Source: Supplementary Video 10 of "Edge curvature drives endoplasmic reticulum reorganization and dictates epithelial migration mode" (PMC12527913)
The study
The authors grow epithelial cell sheets around micropatterned PDMS stencils, lift the stencils off so that cells migrate into gaps with convex and concave edges, and examine how the endoplasmic reticulum (ER) is organised in cells at each kind of edge.

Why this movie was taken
It follows one ER marker live in a cell migrating at a concave gap edge. The cells are MDCK (dog kidney epithelium) expressing LifeAct (actin) and transfected with mCherry-Climp63, a marker of ER sheets; cells with low to moderate expression were chosen to limit overexpression artefacts. No drug is mentioned. It was imaged by SoRa super-resolution spinning-disk confocal. There is a single panel. The intensity colours, dark teal through purple and orange to white, appear to show Climp63 from low to high; no separate LifeAct channel is evident in the first and last frames. The gap side and migration direction are not labelled. One frame every 3 min, clock 0 to 60 min; whether 0 is stencil removal is not stated. Scale bar 5 µm.

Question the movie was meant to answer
Does the distribution of Climp63-labelled ER within the cell change over the hour, and if so, where and in which direction?

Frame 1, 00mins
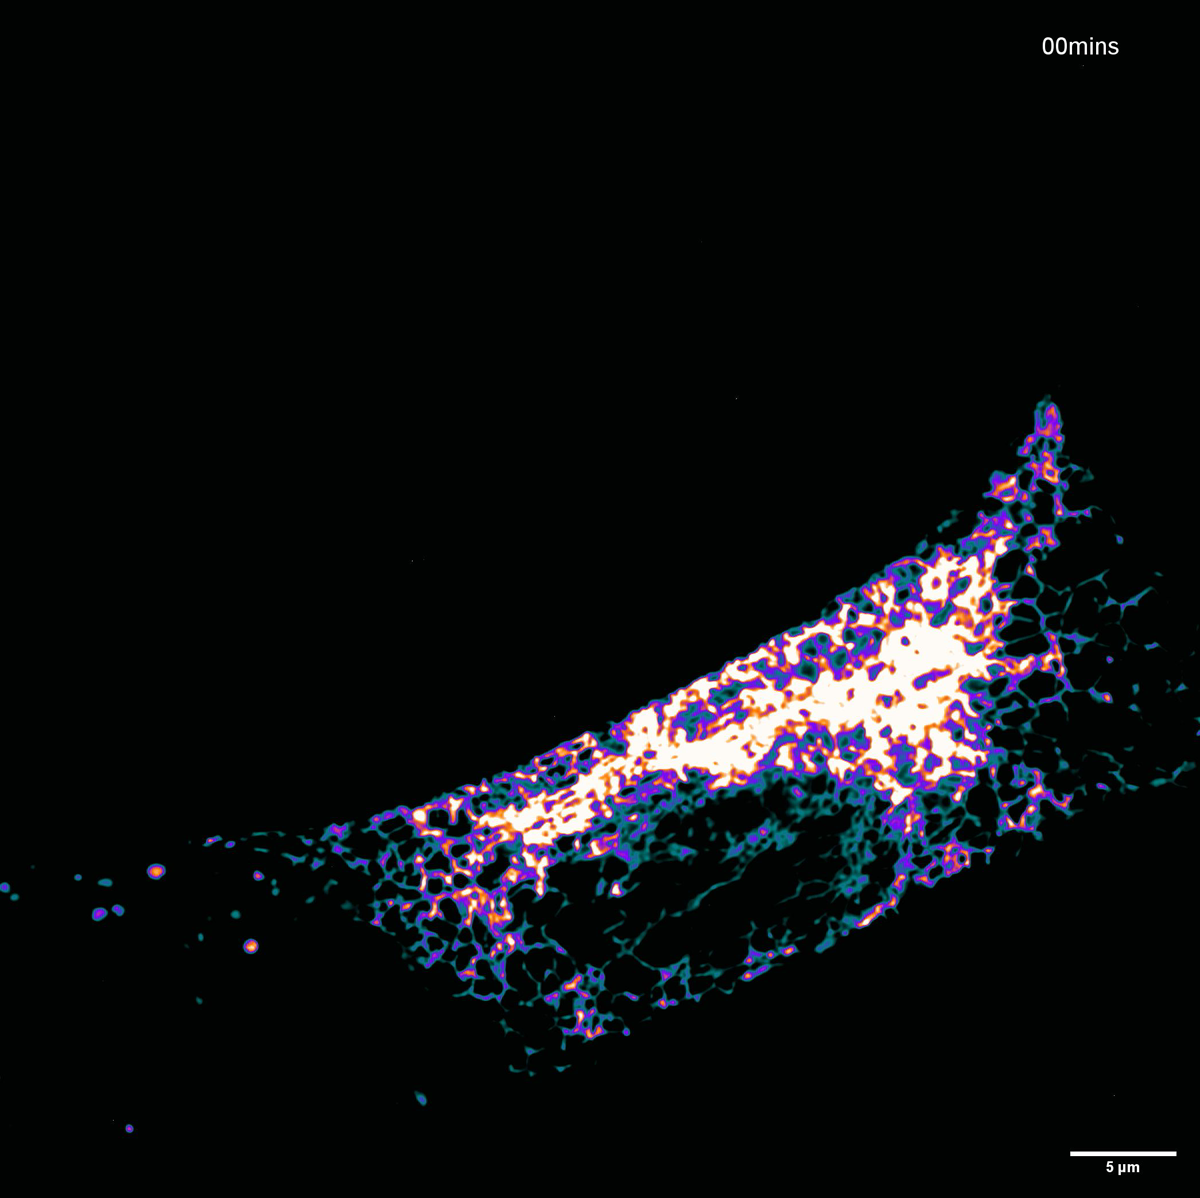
This is an epithelial cell at the concave edge of a gap, where a migrating MDCK sheet must close over free space. In other epithelia, concave edges often carry a contractile actomyosin cable running from cell to cell, whereas convex edges favour lamellipodia. The cell's ER is one continuous membrane system of flat sheets and thin, branching tubules. Climp63 is a membrane protein that sits mainly in sheets, helps set their luminal width and links ER to microtubules, so its distribution reports where sheet-like ER lies. The experiment asks whether that ER redistributes as the cell migrates.

The cell is already polarised at the start. Climp63-rich ER forms a dense, perforated band between a smooth, inward-curving border and a dim oval, probably the nucleus. The band is heaviest toward one end and runs parallel to the border, as if the edge or its cytoskeleton were aligning it. Across the nucleus and along the opposite side, the ER thins to an open polygonal network of tubules, and similar sparse tubules reach out laterally, possibly partly in a neighbour. The unlabelled space beyond the curved border is probably the gap, though untransfected neighbours would look equally dark. The band's densest parts are saturated, hiding differences within them.

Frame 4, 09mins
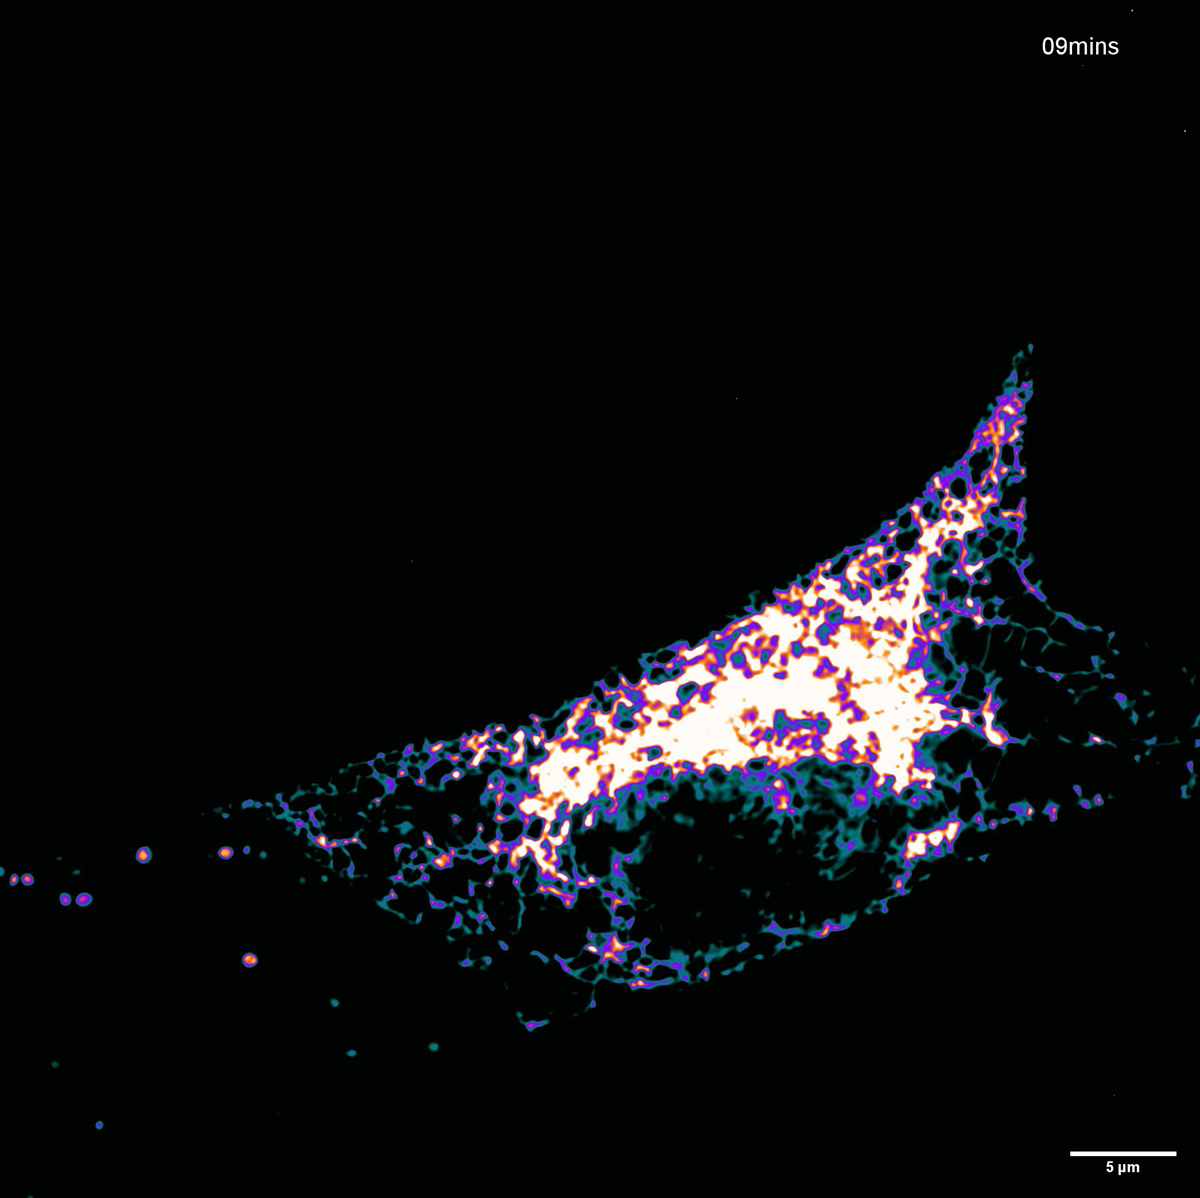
The cell appears to be advancing into the gap while its Climp63-rich ER gathers into a shorter, deeper mass between nucleus and edge. Over nine minutes the curved border moves outward by roughly 2 µm and the opposite side follows, which strengthens the reading that the gap lies beyond the concave border. The cell's pointed corner also extends, mostly in the last three minutes.

The dense ER draws in from both ends of the band and fuses more continuously along the nuclear side. The flank it leaves thins to an open network, and the strip just behind the border stays perforated and less intense. Sheets therefore seem to be consolidating near the nucleus rather than packing against the edge itself, perhaps through microtubule-based pulling or inward actomyosin flow, neither of which is visible here. The fine tubules over the nucleus largely disappear, though a small focus shift could explain that and some of the apparent thickening.

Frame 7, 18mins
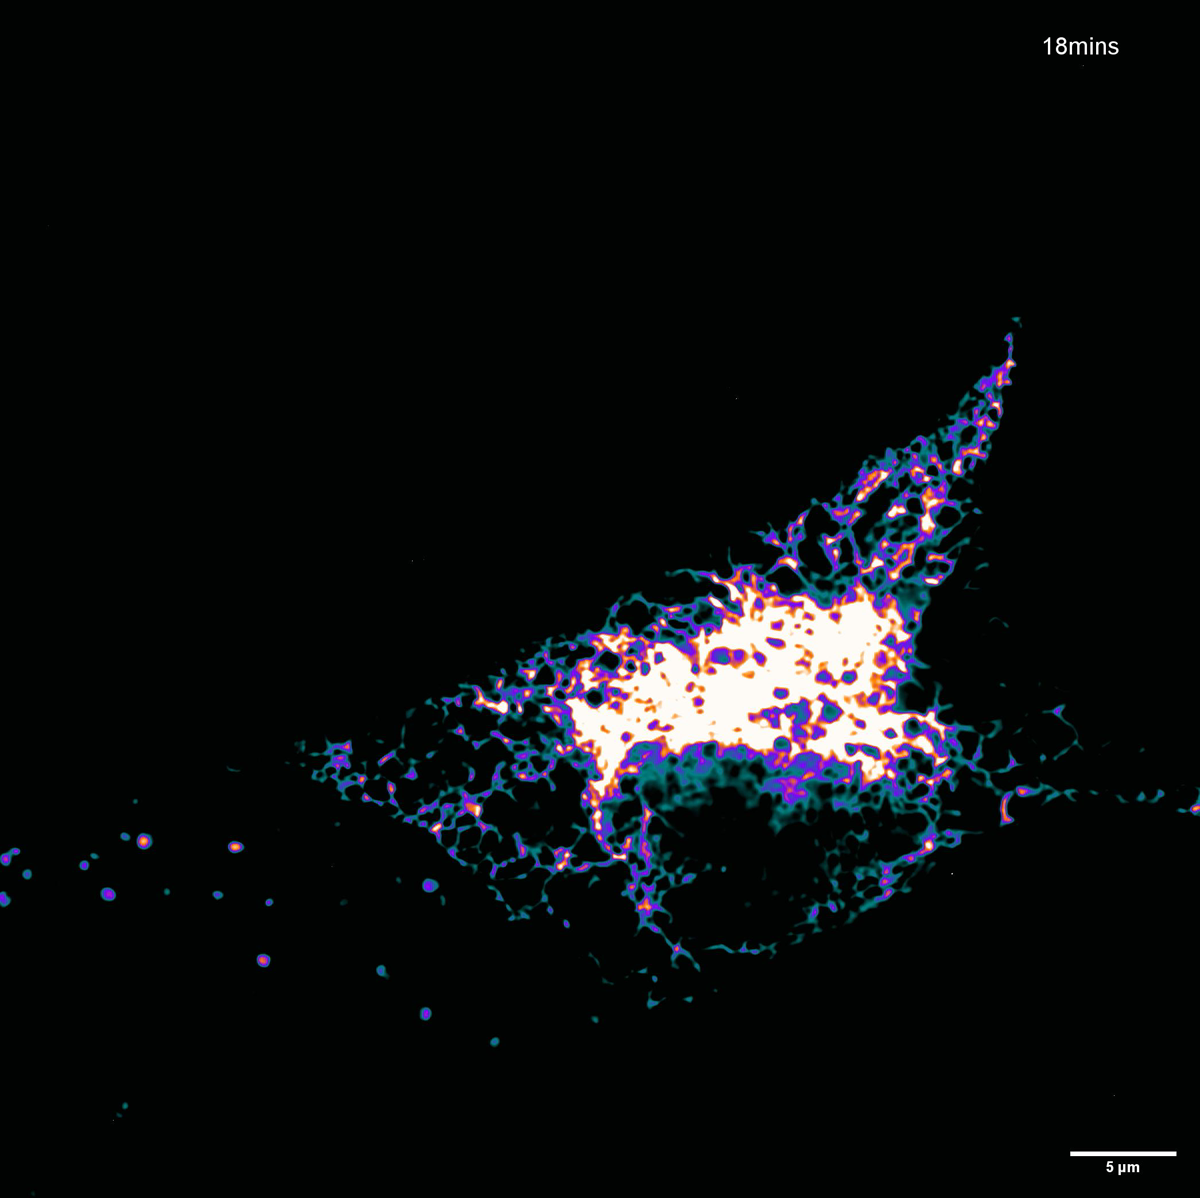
The cell keeps advancing, but its Climp63-rich sheets lag behind the edge. They stay packed against the front of the nucleus as a compact, squarer block, and the growing space ahead of them fills with open ER network. By 18 min the ER's outer limit has moved roughly 3 µm outward along much of the border; the middle of the block's front moves only about 1.5–2 µm, and its corner side hardly advances. The dense arm that reached toward that corner breaks up by 12 min and is an open network by 18 min. Its sheets were probably drawn inward or converted to tubules; the saturated signal cannot tell which.

The formerly smooth limit turns uneven, mostly after 12 min, with thin tubules reaching past it by 18 min. In other cells, tubules extend along microtubules into new protrusions, so the edge may be starting to protrude locally, though neither microtubules nor plasma membrane is visible. The trailing side and the tapered flank also draw in, consistent with net forward movement. On the corner side of the cell, the sparse tubules that had spread away from the block are mostly gone by 18 min, so the ER withdraws from that side too.

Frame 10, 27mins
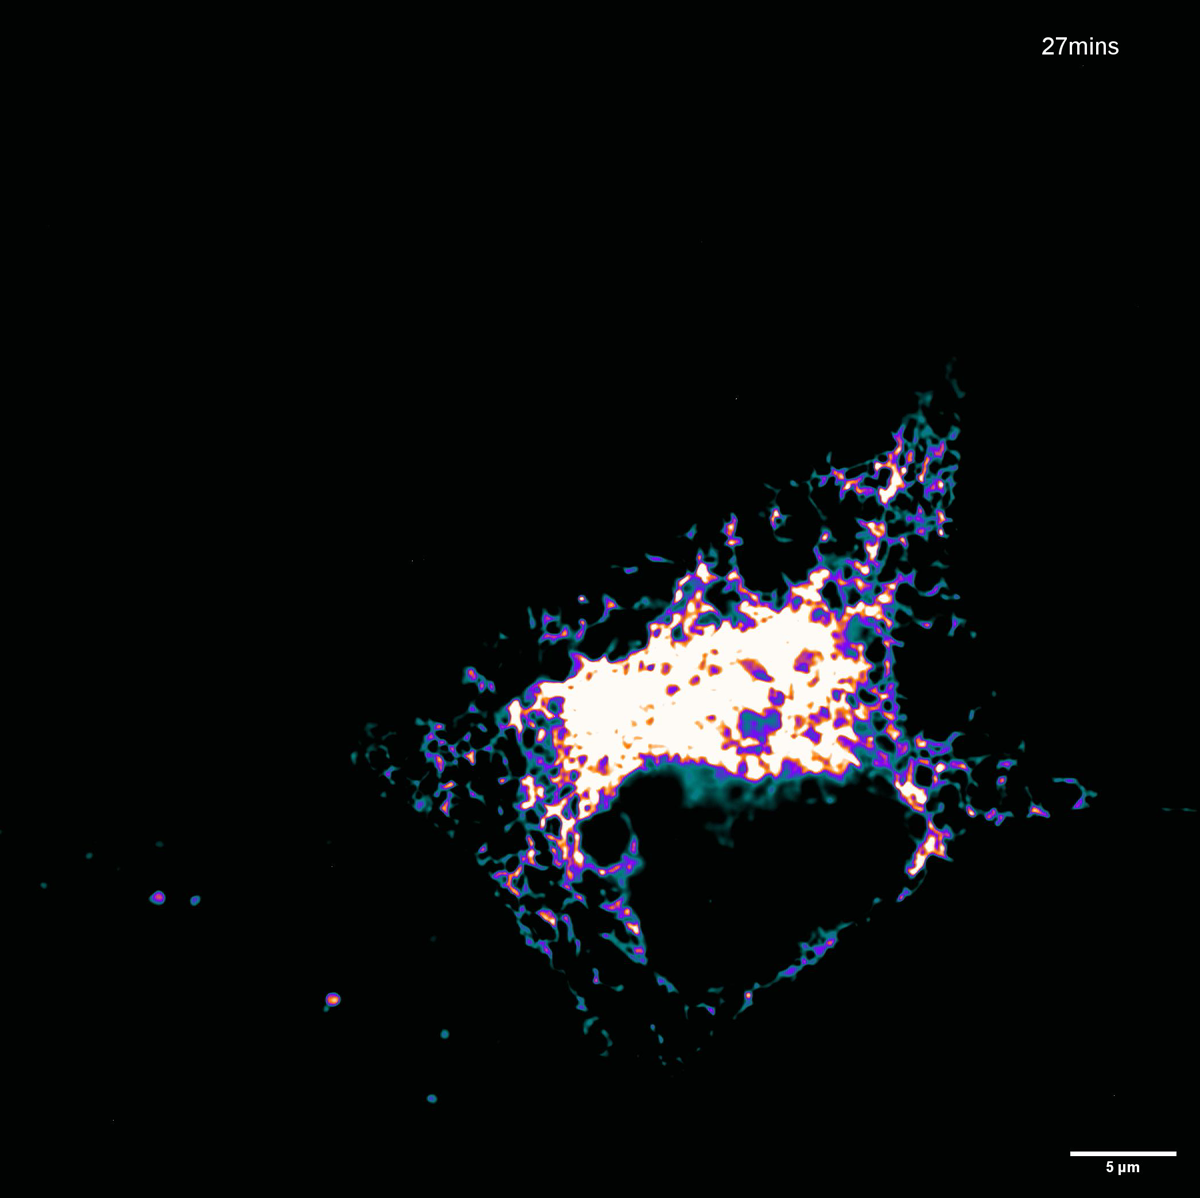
The cell now shortens along its gap-facing side while its Climp63-rich sheets stay in front of the nucleus. The pointed corner holds until 21 min, then pulls back about 3 µm, mostly by 24 min. With the opposite flank also drawing in, the ER's span along the edge shrinks from roughly 39 to 34 µm. A contracting actomyosin cable could do this, but actin is not visible.

The edge-side ER limit moves outward about 1 µm in places. The sheet block keeps pace only toward the flank, where its front also advances about 1 µm and its perforations close; toward the corner its front stays put and its side recedes slightly. Ahead of it the network breaks into scattered pieces: probably tubules now too poor in Climp63, or too far out of focus, to register, rather than severed ER. Smaller sheet patches brighten along both sides of the nucleus.

The rear limit moves backward by about 1–3 µm, most toward the flank, so the net forward translation inferred earlier does not continue; the cell is lengthening front to rear, though a focus change may contribute.

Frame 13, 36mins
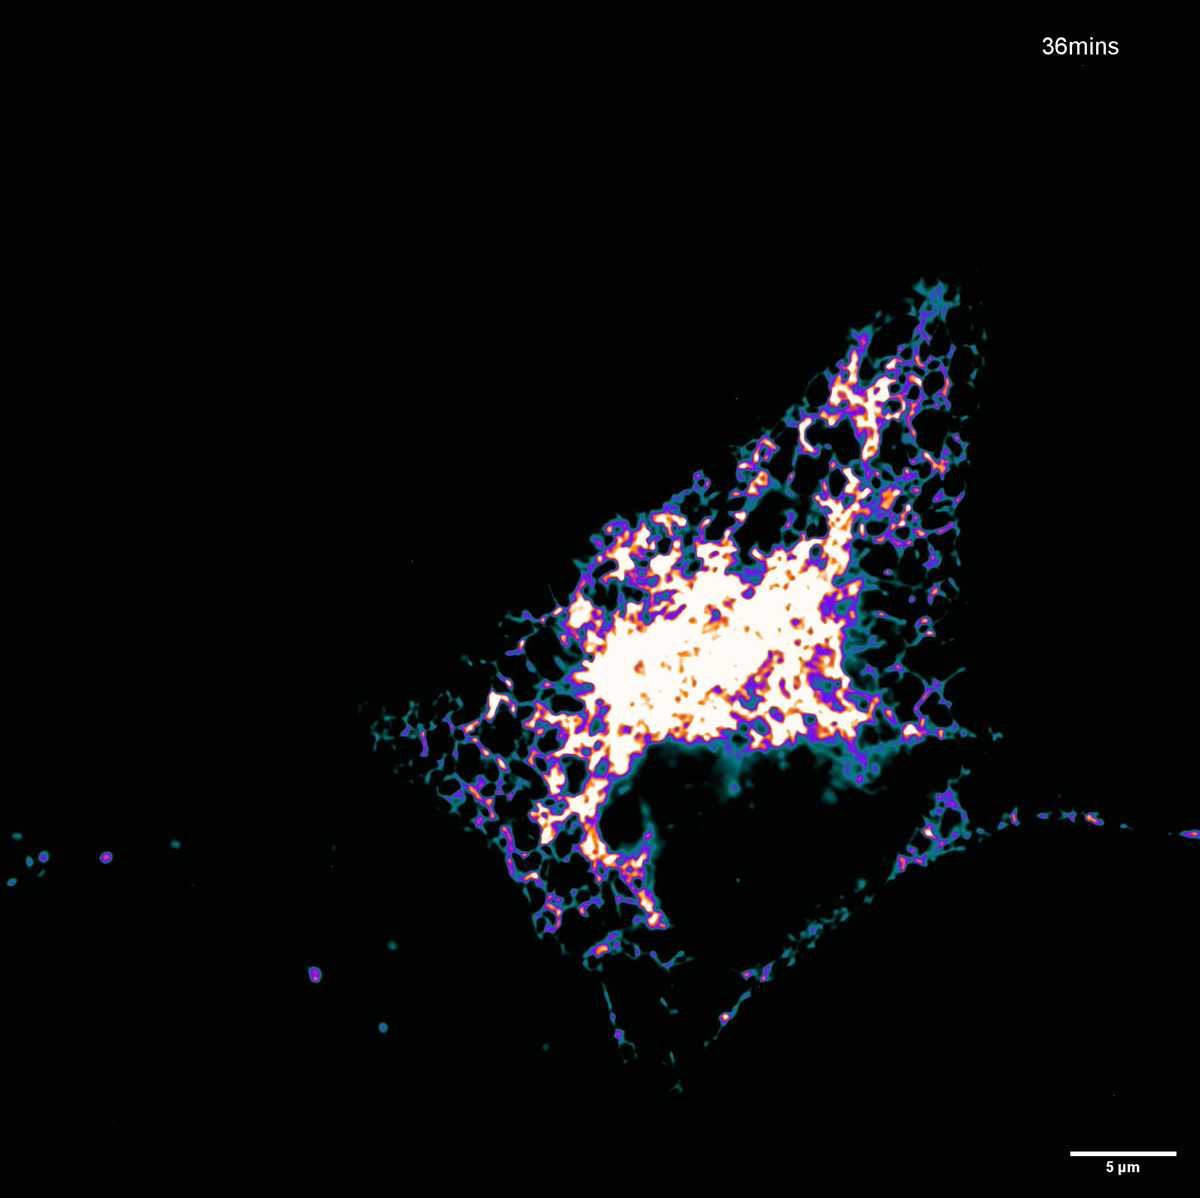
The cell resumes advancing into the gap, and this time its Climp63-rich ER goes with it. The pointed corner reverses its retraction and extends steadily, by nearly 4 µm, while much of the border advances about 2 µm. The sheet block and the nuclear front move forward about 1.5 µm, so part of the sheet shift is probably carriage with the nucleus or cell body.

Sheet-like ER also spreads beyond the block: bright patches form just behind the border, and by 36 min an arm again reaches toward the corner, partly reversing the earlier consolidation. The scattered pieces ahead of the block reconnect into a polygonal network by 33 min, supporting the earlier view that the ER was not severed, though a focus shift could contribute.

The rear barely moves and holds only thin strands, while the patch on the corner side of the nucleus dims. The cell therefore stretches forward, biasing its ER toward the gap. The shortening along the edge has stopped, with the span still near 34 µm.

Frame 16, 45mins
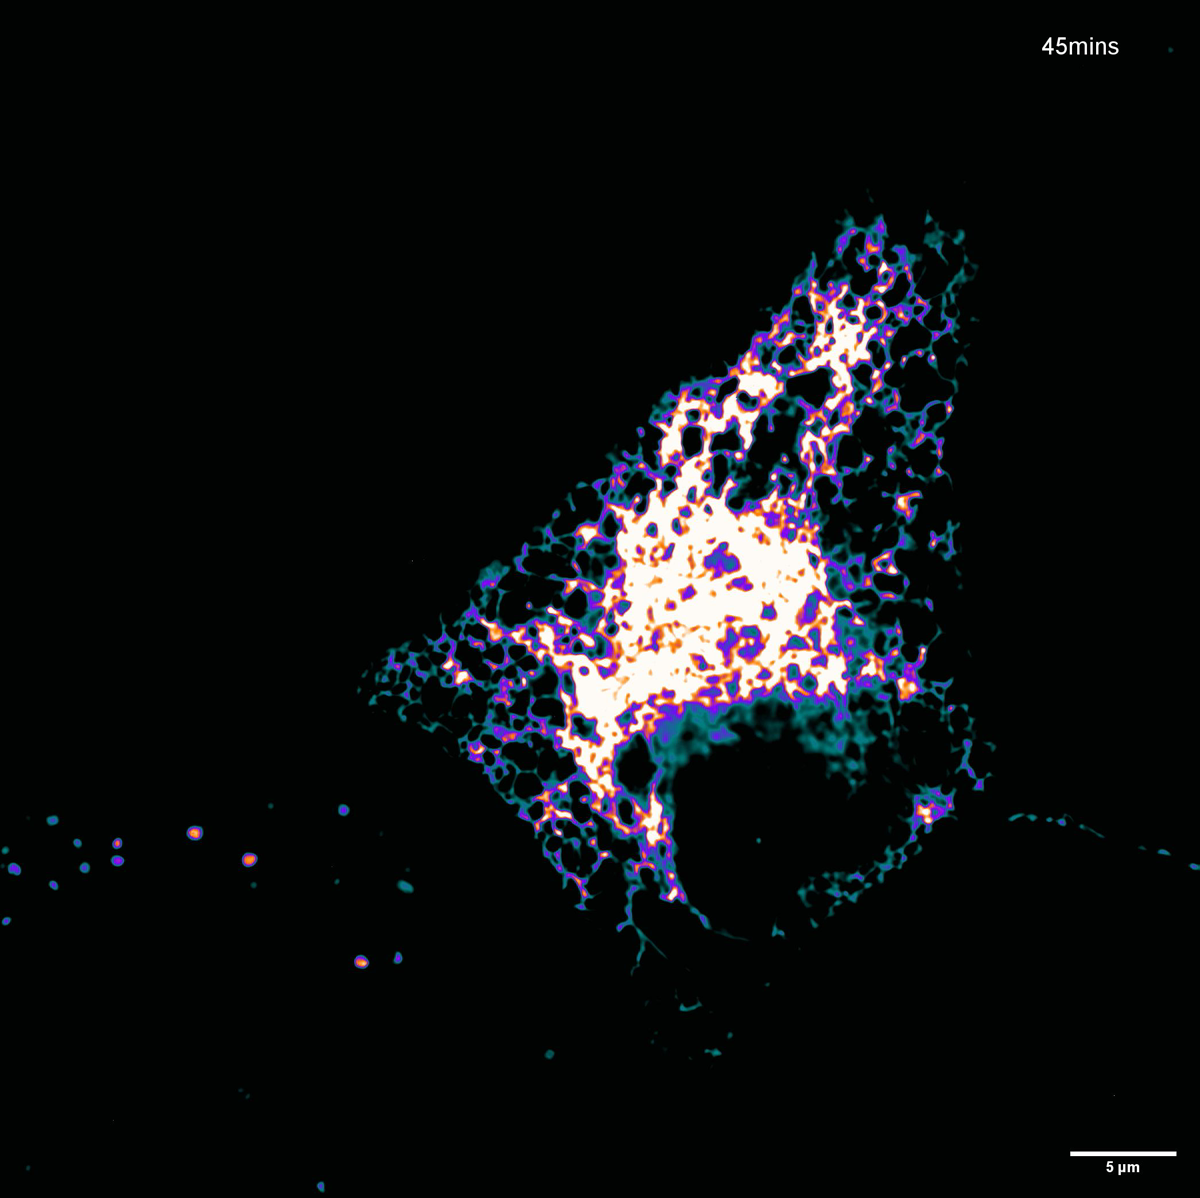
The cell keeps advancing into the gap, and its Climp63-rich ER now moves beyond the perinuclear block toward the edge. The pointed corner broadens as it advances: by 42 min the lead passes to its gap-facing side, and by 45 min ER fills two lobes about 3 µm apart, each roughly 3 µm beyond the corner's earlier limit. The middle of the border also moves out about 3 µm. Such broadening suggests protrusion along the border beside the corner rather than extension of a single tip. The block and nuclear front shift forward roughly 2 µm, so carriage with the cell body still explains part of the change.

Carriage cannot explain the rest. The old arm along the corner side breaks up, while dense ER builds a new bridge from the block to the border by 42 min and joins patches leading toward the gap-facing lobe by 45 min. Climp63-rich ER is therefore being rebuilt along a new route, probably by fusion and sheet expansion, perhaps along microtubules. The block becomes narrower and more perforated, as if feeding this extension, though saturation prevents measuring transfer.

The rear keeps only sparse ER, and its longest strands shorten or fragment, strengthening the bias toward the gap. The earlier compaction against the nucleus now looks temporary.

